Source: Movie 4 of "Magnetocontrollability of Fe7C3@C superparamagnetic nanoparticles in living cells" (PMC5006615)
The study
The authors load cultured human fibrosarcoma cells (HT1080) with carbon-coated iron carbide (Fe7C3@C) superparamagnetic nanoparticles (MNPs), film the living cells with or without a permanent magnet, and examine how particles and cells behave in the field.

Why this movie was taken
It is one of several live recordings of MNP-loaded cells in a constant magnetic field. Cells on glass-bottomed dishes were incubated with MNPs for 24 h, then imaged at 37 °C and 5 % CO2. A small NdFeB magnet (5 x 5 x 5 mm, 0.15 T near its surface) was placed inside the dish; in this movie it lies below the field of view. Observed cells were within about 1 mm of it. Single greyscale transmitted-light panel (the paper's comparable stills are phase contrast), no fluorescent marker. MNPs inside cells form agglomerates of various sizes. The paper gives intervals of 10 min (long recordings) or 1 min (short ones); which applies here is not stated. No clock or scale bar is printed.

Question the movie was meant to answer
In a magnetic field, how are MNP agglomerates inside a cell arranged relative to the magnet and to the cell's own movement over time?

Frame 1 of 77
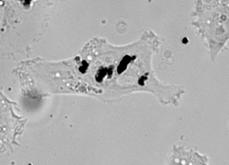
This HT1080 fibrosarcoma cell is a crawling cell carrying a magnetic cargo. Such cells normally move by pushing out actin-rich lamellipodia, gripping the glass through adhesions and contracting the rear with myosin. Particles taken up over 24 h probably sit in endosomes and lysosomes, which in other cells dynein gathers along microtubules near the nucleus. The magnet can act on the cargo in two ways: the field gradient pulls agglomerates toward it, and the field turns elongated ones along its lines. Cytoskeletal crowding, tethering and motor transport oppose or redirect both, so the test is whether cargo position follows the magnet or the cell's own polarity.

At this point the cell is well spread and attached, with ruffled protrusions at both ends and smooth concave edges between them that suggest contractile tension. No front can be assigned from one frame. Four dense, light-absorbing agglomerates lie in the cell body, around a pale oval that is probably the nucleus, and none is pressed against the membrane facing the magnet. The largest is elongated, and it and some of its neighbours tilt in a similar oblique direction. That could reflect field alignment, but packing around the nucleus could produce it too. Smaller vesicles cluster along the magnet-side margin; their contents are unknown.

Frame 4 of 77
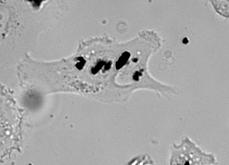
The cell is remodelling its grip on the glass without yet moving as a whole. The ruffled end nearest the pale oval thins into a tapered process with deeply curved flanks, probably because actin protrusion there is failing while myosin tension pulls against the remaining adhesions. The opposite end loses its ruffles but hardly advances, whereas thin lamellae broaden along both long sides, so polarity remains unsettled.

The four large agglomerates shift slightly together, away from the thinning end and also away from the magnet, while a particle outside the cell stays put. Movement of the surrounding cytoplasm probably outweighs any net magnetic pull here. The two central agglomerates touch briefly and separate, and a small piece parts from the largest, so these contacts are loose. The largest keeps its oblique tilt despite this, which favours field alignment without proving it.

Neighbouring cells move far between frames, suggesting 10-minute rather than 1-minute intervals.

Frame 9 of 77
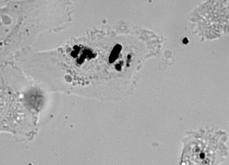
The cell is abandoning its tapered process and respreading. The process releases its last grip and is drawn in by about frame 8, probably as adhesions fail under myosin tension. The two ruffled patches on the side away from the magnet join into one broad lamella, while a thin, smoother sheet persists on the magnet side.

All four large agglomerates travel away from the retracting process and again away from the magnet, so flow or repositioning of the cell interior still probably outweighs magnetic pull. The two farthest from the process close their gap and touch, perhaps through magnetic attraction or simple crowding. Smaller particles line up in a short chain, and the largest agglomerate turns slightly steeper, closer to the magnet's direction; both fit field alignment, but cell remodelling could also turn them.

Round pale vesicles appear among the granules and beside an agglomerate, possibly macropinosomes or swollen endosomes. The pale oval fades as the cell respreads, so my nuclear identification is now doubtful.

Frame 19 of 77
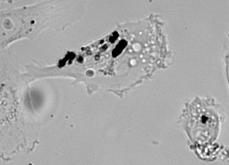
The cell settles its polarity, with a front pointing sideways to the magnet rather than toward it. The ruffled lamella broadens into a fan, while the opposite end narrows into a tail with taut, curved flanks, consistent with actin-driven protrusion in front and myosin contraction behind. Bright, round vesicles multiply and enlarge behind the ruffles; they are probably macropinosomes.

The cargo reorganises around this axis. By frame 13 the joined agglomerates have split: one part stays at the tail base, while the other moves forward along the margin away from the magnet. The small agglomerates on the front side of the largest pass behind it, and several later join a loose row along that margin. Cytoplasmic flow or motor transport probably dominates over magnetic pull.

The largest agglomerate tilts back to about 40° from the magnet's direction, reversing its earlier turn. A fixed field should not turn it back, so the cell's new axis is a likelier cause.

A neighbour reaches the agglomerate that lay on the glass at frames 12-13 and carries it off by frame 14. Cells therefore still gather cargo while the magnet is present.

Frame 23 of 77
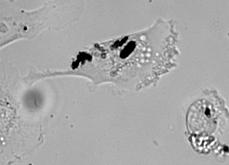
The cell is now crawling persistently sideways to the magnet, and its cargo travels with it. The ruffled front advances while the tail tip holds, so the tail is drawn into a thinner strand, probably by contraction against its remaining adhesions. The tail-base agglomerate moves forward faster than the largest one, closing the gap, and neither shifts noticeably toward the magnet. Forward transport of the cell interior probably explains this.

The agglomerates also join. By frame 20 the tail-base one has picked up its small neighbour, giving a bent cluster. Small ones attach behind the agglomerate at the far margin, forming a chain beside the largest. End-to-end joining fits magnetic attraction, though crowding could help. The chain first lies parallel to the largest, then leans toward the margin, while the largest keeps its tilt, so local confinement probably competes with the field.

Behind the ruffles, the largest bright vesicles give way to a cluster of smaller ones near the largest agglomerate, consistent with macropinosomes shrinking as they move inward.

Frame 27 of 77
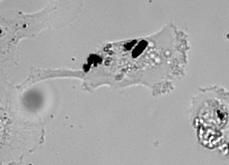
The cell keeps crawling sideways to the magnet, now as a steadily moving unit. The front, the largest agglomerate and the tail-base cluster advance by nearly the same distance, so that cluster is no longer catching up. Shared transport with the cell body explains this better than magnetic pull. The tail stays anchored and broadens into a thin sheet as the body moves away, so its adhesions probably resist release. Scalloped edges on the magnet side suggest tension between remaining adhesions.

The chain beside the largest agglomerate compacts into one wedge, bending by frame 25 and then lying roughly parallel to its neighbour again. Magnetic attraction could tighten it, as could squeezing against the margin. The largest keeps its tilt.

A small particle stays behind on the glass as the rear passes; it was either shed or already lay there. Some bright vesicles behind the front look fewer and larger, possibly through macropinosome fusion, so the earlier shrinkage is not uniform.

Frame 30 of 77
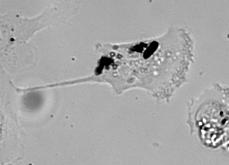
The cell moves in two phases: the front advances first, then nearly stalls while the rear and cargo catch up. As they do, the tail narrows from a sheet into a straight, taut strand with its forked tip still anchored. Myosin contraction against a persistent far adhesion probably draws the body forward. On the magnet side, the rearmost scallop gives way to one long curve while a point farther forward holds, suggesting selective adhesion release.

The tail-base cluster and the largest agglomerate travel forward almost equally, narrowing their distance to the front without closing on each other. Both also shift slightly toward the magnet, but so does the nearby cell margin, so this could be cell reshaping. The largest keeps its tilt. The neighbouring wedge loosens and trails rearward along the margin, so its earlier compaction was reversible and its shape probably depends on confinement and flow. The bent tail-base cluster becomes more compact as it reaches small ring-like vesicles ahead of it.

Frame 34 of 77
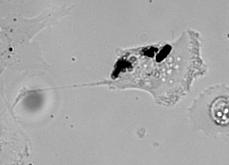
The cell frees its rear corners and becomes slimmer, while the tail remains an anchor. The front and the largest agglomerate advance fairly steadily, but the rear corner opposite the magnet holds its place until frame 33 and then withdraws within one interval. The tail-base cluster jumps forward with it, closing part of its gap to the largest agglomerate. Sudden adhesion failure under myosin tension would explain this. The scallop point on the magnet side also disappears after a brief regrowth, and the tail thins to a beaded strand, as if its contents were draining into the body or it were being stretched.

The cargo edges toward the magnet again, but the margin opposite the magnet moves inward similarly, so narrowing of the cell could account for it. The largest agglomerate keeps its tilt, roughly matched by the cluster's long arm. This fits field alignment, though both also survive a sudden forward pull. Ring-like vesicles now crowd against the cluster, possibly particle-laden endosomes; the wedge loosens, then compacts again.

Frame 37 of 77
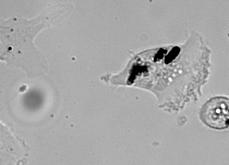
The cell frees itself by breaking its tail, not by releasing it. Within one interval the strand snaps, leaving a short stub on the body and the tip on the glass. The tip straightens into a rod, then contracts into a small round body, as an isolated membrane-bound fragment would. Contractile tension probably exceeded the strand's strength before the tip's adhesions failed. The body does not leap forward: the front advances modestly, with ruffling shifting toward the magnet-side corner, while the rear is remodelled. The rear corner opposite the magnet then withdraws, leaving a new, blunt tail.

That retraction probably drives the tail-base cluster, which moves farther forward than the largest agglomerate and noticeably toward the magnet, ending against the near margin. Magnetic pull could assist, but the largest shifts little that way. The wedge becomes compact and parallel to the largest, and the cluster's long arm steepens. Similar tilts favour field alignment, though squeezing between margins could also rotate them.

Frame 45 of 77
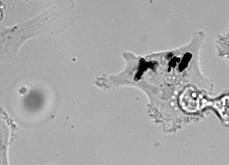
The cell turns its front toward the magnet side, but its cargo does not lead the turn. Ruffling fades along the old front from about frame 41, leaving a taut concave edge there, while a ruffled lamella persists and extends on the magnet side. The rear re-protrudes at a spike and a ruffle-tipped process, so polarity is unsettled again. Contact with the rounded neighbour may contribute.

That neighbour stays round from about frame 37 to 44, then appears deeply constricted, with one lobe against or over our cell. This is probably cytokinesis: in the study's no-magnet recording, a dividing cell also stays round for about seven frames before it cleaves. A rounding this long is typical of mitosis if the interval is 10 minutes.

The tail-base cluster moves slightly away from the magnet, weakening my suggestion that magnetic pull assisted its earlier shift. The largest agglomerate and the wedge move forward and slightly toward the magnet, but their margin moves inward too. The new ruffles contain no large agglomerates. The wedge loosens and sheds a piece, while the largest steepens from about 40° to under 30° from the magnet's direction. Because this comes with the cell's turn, the turning cytoplasm explains it at least as well as field alignment.

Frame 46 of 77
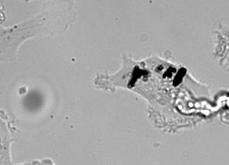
The cell lets go of its far, front-side corner, and its recoil carries the cargo toward the magnet. The corner is withdrawn within one interval and the concave edge beside it collapses into a sloping margin, probably through adhesion failure under myosin tension. The magnet-side ruffles hardly advance, so this is retraction more than crawling.

The largest agglomerate moves farthest, ending against the collapsing margin; the wedge and tail-base cluster move less. Pushing by the retracting cortex explains this gradient better than magnetic pull alone. The cluster, however, again nears the magnet-side margin while its own far margin shifts less, so some pull remains possible. All three also drift rearward, away from the front corner.

The largest agglomerate and the cluster's long arm nearly keep their tilts despite this jolt, so they are carried bodily rather than tumbled; field alignment or a stiff surrounding cytoplasm could both hold them. The wedge compacts and reorients, and the small piece beside it separates further.

The neighbour's near lobe becomes elongated and irregular but stays linked to the far one. Daughter cells commonly deform and bleb like this while they separate, so cytokinesis remains the best reading.

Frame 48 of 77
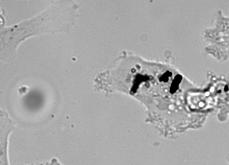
The cell now turns toward the magnet side and crawls that way. Its ruffled lamella there widens and advances, while the far front-side margin keeps closing in behind it, consistent with actin protrusion in front and myosin contraction behind. Bright vesicles appear in numbers behind the ruffles at frame 47; by frame 48 they are fewer, larger and deeper, probably macropinosomes moving inward and fusing. The rear is not simply retracting: the notch between spike and process fills with a thin sheet.

The large cargo shifts toward the magnet; the wedge does so almost entirely in the second interval. The largest agglomerate stays beside the advancing far margin, so cell movement can explain its travel. The tail-base cluster is more telling, because nearby ring-like vesicles lag and its far margin spreads away; yet the near margin advances too, so pull remains unproven. The detached small piece rejoins the wedge, fitting reversible magnetic attraction or crowding, and the main tilts change only slightly.

The neighbour's lobe partly withdraws and small blebs appear, which fits a daughter cell finishing cytokinesis better than a dying one, though one blebbing frame cannot decide it.

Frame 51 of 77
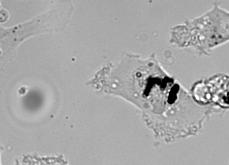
The cell keeps its magnet-side front, but mainly reshapes and repacks its contents. The ruffles advance only modestly, while the far margin draws inward, probably under myosin tension. The opposite process still ruffles and extends slightly, so the old rear has not become a simple tail.

The cargo gathers. The tail-base cluster moves sideways toward the wedge, and its short arm meets the wedge by frame 50, making one arch. This bridge runs across the largest agglomerate's tilt, so it is not simple chaining along field lines; confinement or inward flow probably contributes. A smooth, pale body sits on the magnet side of the arch. It shows no nucleoli and travels with the cargo, so it is more likely a large vesicle than the nucleus.

The largest agglomerate moves toward the magnet, mostly between frames 49 and 50, but the far margin follows by a similar distance. The cluster leaves the magnet-side margin, weakening the case for net pull. Its long arm and the largest agglomerate stay nearly parallel, compatible with alignment.

The neighbour's lobe rounds and pulls back beside a second lobe, as separating daughters would.

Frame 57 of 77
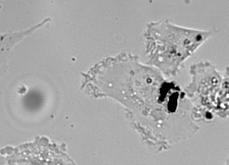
The cell reverses its polarity, and the former rear becomes its broadest ruffled edge. From about frame 53 the narrow process there widens into a lamella along the far side, while magnet-side ruffling shrinks to a strip facing the old rear. Rac-driven actin assembly has probably shifted. A neighbour's lamella reaching our cell by frame 56 may have contributed, but the widening began before contact.

The cargo does not lead this turn: the arch folds into a compact cluster away from the new front. The largest agglomerate moves toward the magnet, partly matched by the far margin. A piece from the wedge side joins its far end at frame 53, bends into a hook, and by frame 57 a small piece lies separate. This fits reversible magnetic chaining, with crowding against the margin as an alternative. The largest also steepens again, to about 10-15° from the magnet's direction. It rotates while the cell reverses in a constant field, so the cell probably turns it, whether or not the field helps.

The rounded neighbour now respreads with a lamella, which argues against its dying. The neighbour touching our cell carries an agglomerate at its trailing corner, away from the magnet, so cell polarity can outweigh pull there too.

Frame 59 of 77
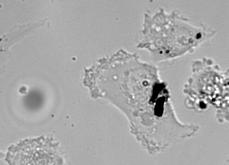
The cell completes its reversal by pulling in its new rear, while the new front reshapes but scarcely advances. The thin sheet facing the blebbing neighbour withdraws in stages, leaving a taut concave edge and a narrow anchored process near the magnet side, probably through myosin contraction and uneven adhesion release.

The retracting rear probably pushes the cargo forward, sideways to the magnet. The largest agglomerate moves farther than the ring-like vesicle ahead of it and slips slightly toward the magnet, mainly by frame 58, while the hooked cluster barely shifts that way. Such unequal movement argues against a uniform pull. The loose piece rejoins the hook at frame 58, then both pack against the margin; attraction and squeezing could each contribute. The largest nearly keeps its steep tilt, again compatible with alignment.

The touching neighbour narrows to a point contact, then separates, possibly through contact inhibition. The blebbing neighbour's lamella breaks into lobes and blebs, so its respreading is unsteady; daughter cells often bleb as they re-adhere.

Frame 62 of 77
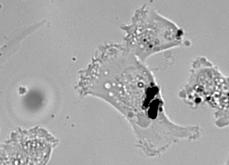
The cell crawls again with its reversed polarity, sideways and slightly away from the magnet. Its front ruffles advance on the far side, while those facing the magnet fade rearward into a smooth, curved margin, consistent with actin assembly concentrating in front and myosin tension behind. Both rear corners hold, so the tail stretches between adhesions. Bright vesicles appear near the front and enlarge farther back, probably as macropinosomes.

The cargo moves mainly forward with the collapsing far margin and only slightly toward the magnet. The hook breaks up: one small piece sits at the cluster's far end, another beside the largest agglomerate. Such contacts remain reversible, while the largest keeps its steep tilt.

The neighbour touches our cell again, weakening my contact-inhibition suggestion. Its tail retracts sharply by frame 61, carrying its agglomerate forward, and two small agglomerates move away from the magnet. Cell contraction or transport probably overrides any pull there.

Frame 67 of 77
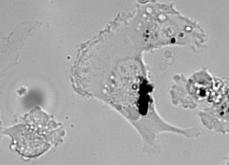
The cell flattens into a broad front, and its cargo lines up with the magnet without moving toward it. Actin assembly probably spreads the lamella forward and along the neighbour, until no clear boundary separates the two sheets; overlap is likelier than fusion. The front also meets a small particle on the glass at frame 66 and it lies farther ahead at frame 67, probably pushed. At the rear, the ruffled lobe shrinks and both corners taper into tails under probable myosin tension.

Between frames 64 and 65 the cluster closes its gap to the largest agglomerate and turns steeper. By frame 67 they form one compact column within about 5-10° of the magnet's direction, the clearest alignment so far. The adjoining margin also steepens, so squeezing may contribute. The column moves forward and slightly away from the magnet, beside a granular oval that is probably the nucleus.

In the neighbour, small agglomerates stack in the same direction while moving slightly away from the magnet. Its larger one moves magnetward by frame 66, then stops near the margin, so pull is possible there. The blebbing cell extends a lamella again, and a second particle-bearing cell spreads beside it from the same mass. They are probably sister cells, which supports the earlier cytokinesis.

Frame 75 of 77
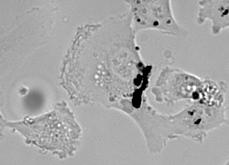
The cell keeps its front sideways to the magnet, but its cargo loses the neat alignment seen at frame 67. The column leans obliquely by frame 70, separates into roughly parallel rods at frames 71-72, then by frame 75 rejoins as an oblique chain along the trailing margin. Repulsion between side-by-side magnetised rods could help separate them, and end-to-end attraction could rejoin them; cortical reshaping is an alternative. The lean makes squeezing by the margin a likelier contributor to the earlier column.

The column also drifts slightly away from the magnet. One small agglomerate leaves it and travels farther that way along the rear margin, so transport or cortical flow probably outweighs pull. The upper neighbour's largest agglomerate likewise moves away as that cell shifts, weakening my suggestion of pull there.

The front reaches the small glass particle at frame 73, after which it no longer lies ahead of the cell; uptake or carriage over the lamella is probable. Bright vesicles behind the ruffles later cluster near the nucleus, again resembling macropinosomes. One rear process meets the probable sister of the blebbing cell and broadens. The blebbing cell's lamella approaches, then partly withdraws; its sustained spreading favours survival.

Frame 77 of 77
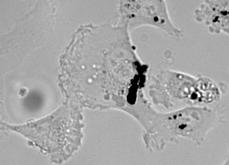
The cell ends the movie losing its magnet-facing tail while its cargo keeps an oblique, forked chain. The tail narrows at frame 76, then withdraws by frame 77, leaving frayed strands that are probably retraction fibres; adhesion failure under myosin tension would explain this. The front hardly advances as the lower neighbour protrudes into contact with it. Bright vesicles spread toward the front, so my inward macropinosome route is not general.

The column shifts forward and slightly away from the magnet. Its side rod closes up at frame 76, the stack then forks, and a small agglomerate joins its far end, fitting reversible magnetic contacts or crowding.

In the neighbour behind the tail, one agglomerate separates into a row of three and the larger one turns crosswise to the magnet's direction, so my alignment argument does not hold for every agglomerate. Both move slightly magnetward, but that cell is reshaping too. Overall, cell polarity and contraction explain cargo position better than magnetic pull. The field may influence orientation and joining, but cell reshaping could produce much of what is seen.

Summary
This HT1080 cell moves by combining ruffled protrusion at one edge with tension and adhesion release elsewhere, probably actin assembly and myosin contraction. The magnetic cargo mostly travels with these changes. Times are frame numbers because the interval is not stated; 10 min (roughly 12-13 h in total) is likely, since a neighbour stays rounded for about eight frames before cleaving, typical of mitosis at that rate.

- Frames 1-9: the cell retracts one process and respreads, with four large agglomerates spread through its body.
- Frames 12-14: a neighbour picks up an agglomerate from the glass.
- Frames 19-34: our cell crawls sideways to the magnet, with much of its cargo along the margin away from the magnet.
- Frames 35-37: its tail snaps and leaves a fragment.
- Frames 45-51: the front turns toward the magnet and the cargo gathers.
- Frames 53-62: polarity reverses, and the cargo ends up on the new trailing side.
- Frames 63-77: the lamella broadens away from the cargo. The agglomerates form a column by frame 67, part into rods at 71-72, and rejoin as a forked chain by 75-77. A magnet-facing tail withdraws at 76-77.

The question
The movie answers this partly. Elongated agglomerates often lie roughly parallel and join end to end, most clearly as a magnet-pointing column at frame 67. Magnetic endosomes are known to chain and align in applied fields in living cells (PMC2850365), so this is plausible. But the largest agglomerate, although it always leans to the same side, lies about 40° from the magnet's direction in frames 17-39 and about 10-20° in most frames from 52 on. A 5-mm magnet's field should hardly change direction across a cell, so the turn, which accompanies the cell's change of polarity, is probably cell-driven. Shared tilts also occur among agglomerates in a no-magnet recording, although few of them are independent. Field alignment is therefore possible, not shown.

Position follows cell movement better: in frames 23-51 the largest agglomerate lies in roughly the third of the cell's depth farthest from the magnet, and it trails the reversed front at 59-77. In a companion recording with the magnet also below, the cargo stays on the magnet side of the cell's centre in nearly every frame. This cell shows that such a bias is not universal. Measured field direction and matched no-magnet cells are needed.

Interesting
1. Polarity reverses with the cargo aboard (frames 53-62), and the cargo becomes rearward afterwards. The load does not prevent repolarisation; whether it biases the choice of front is a guess. The reversal is clear, its cause is not. Live Rac and myosin reporters in loaded and unloaded cells, with and without the magnet, could test this.

2. The tail breaks instead of detaching, and its fragment rounds up (frames 35-37). Adhesions may have outlasted the strand. The break is clear, the mechanism moderately likely. Paxillin imaging, traction-force microscopy and mild myosin inhibition could test it; unloaded cells would show whether particles matter.

3. A particle-bearing neighbour rounds (about 37-44), constricts (45), blebs, and is followed by two spread, particle-bearing cells (by 67-77). This is probably division with cargo passed to both daughters; a cell in a no-magnet recording follows a similar sequence. Part of it lies outside the field, so the sisters' identity is likely, not certain. A chromatin label and an anaphase reporter would settle it, and counting cargo per daughter would show whether the field biases its partition.

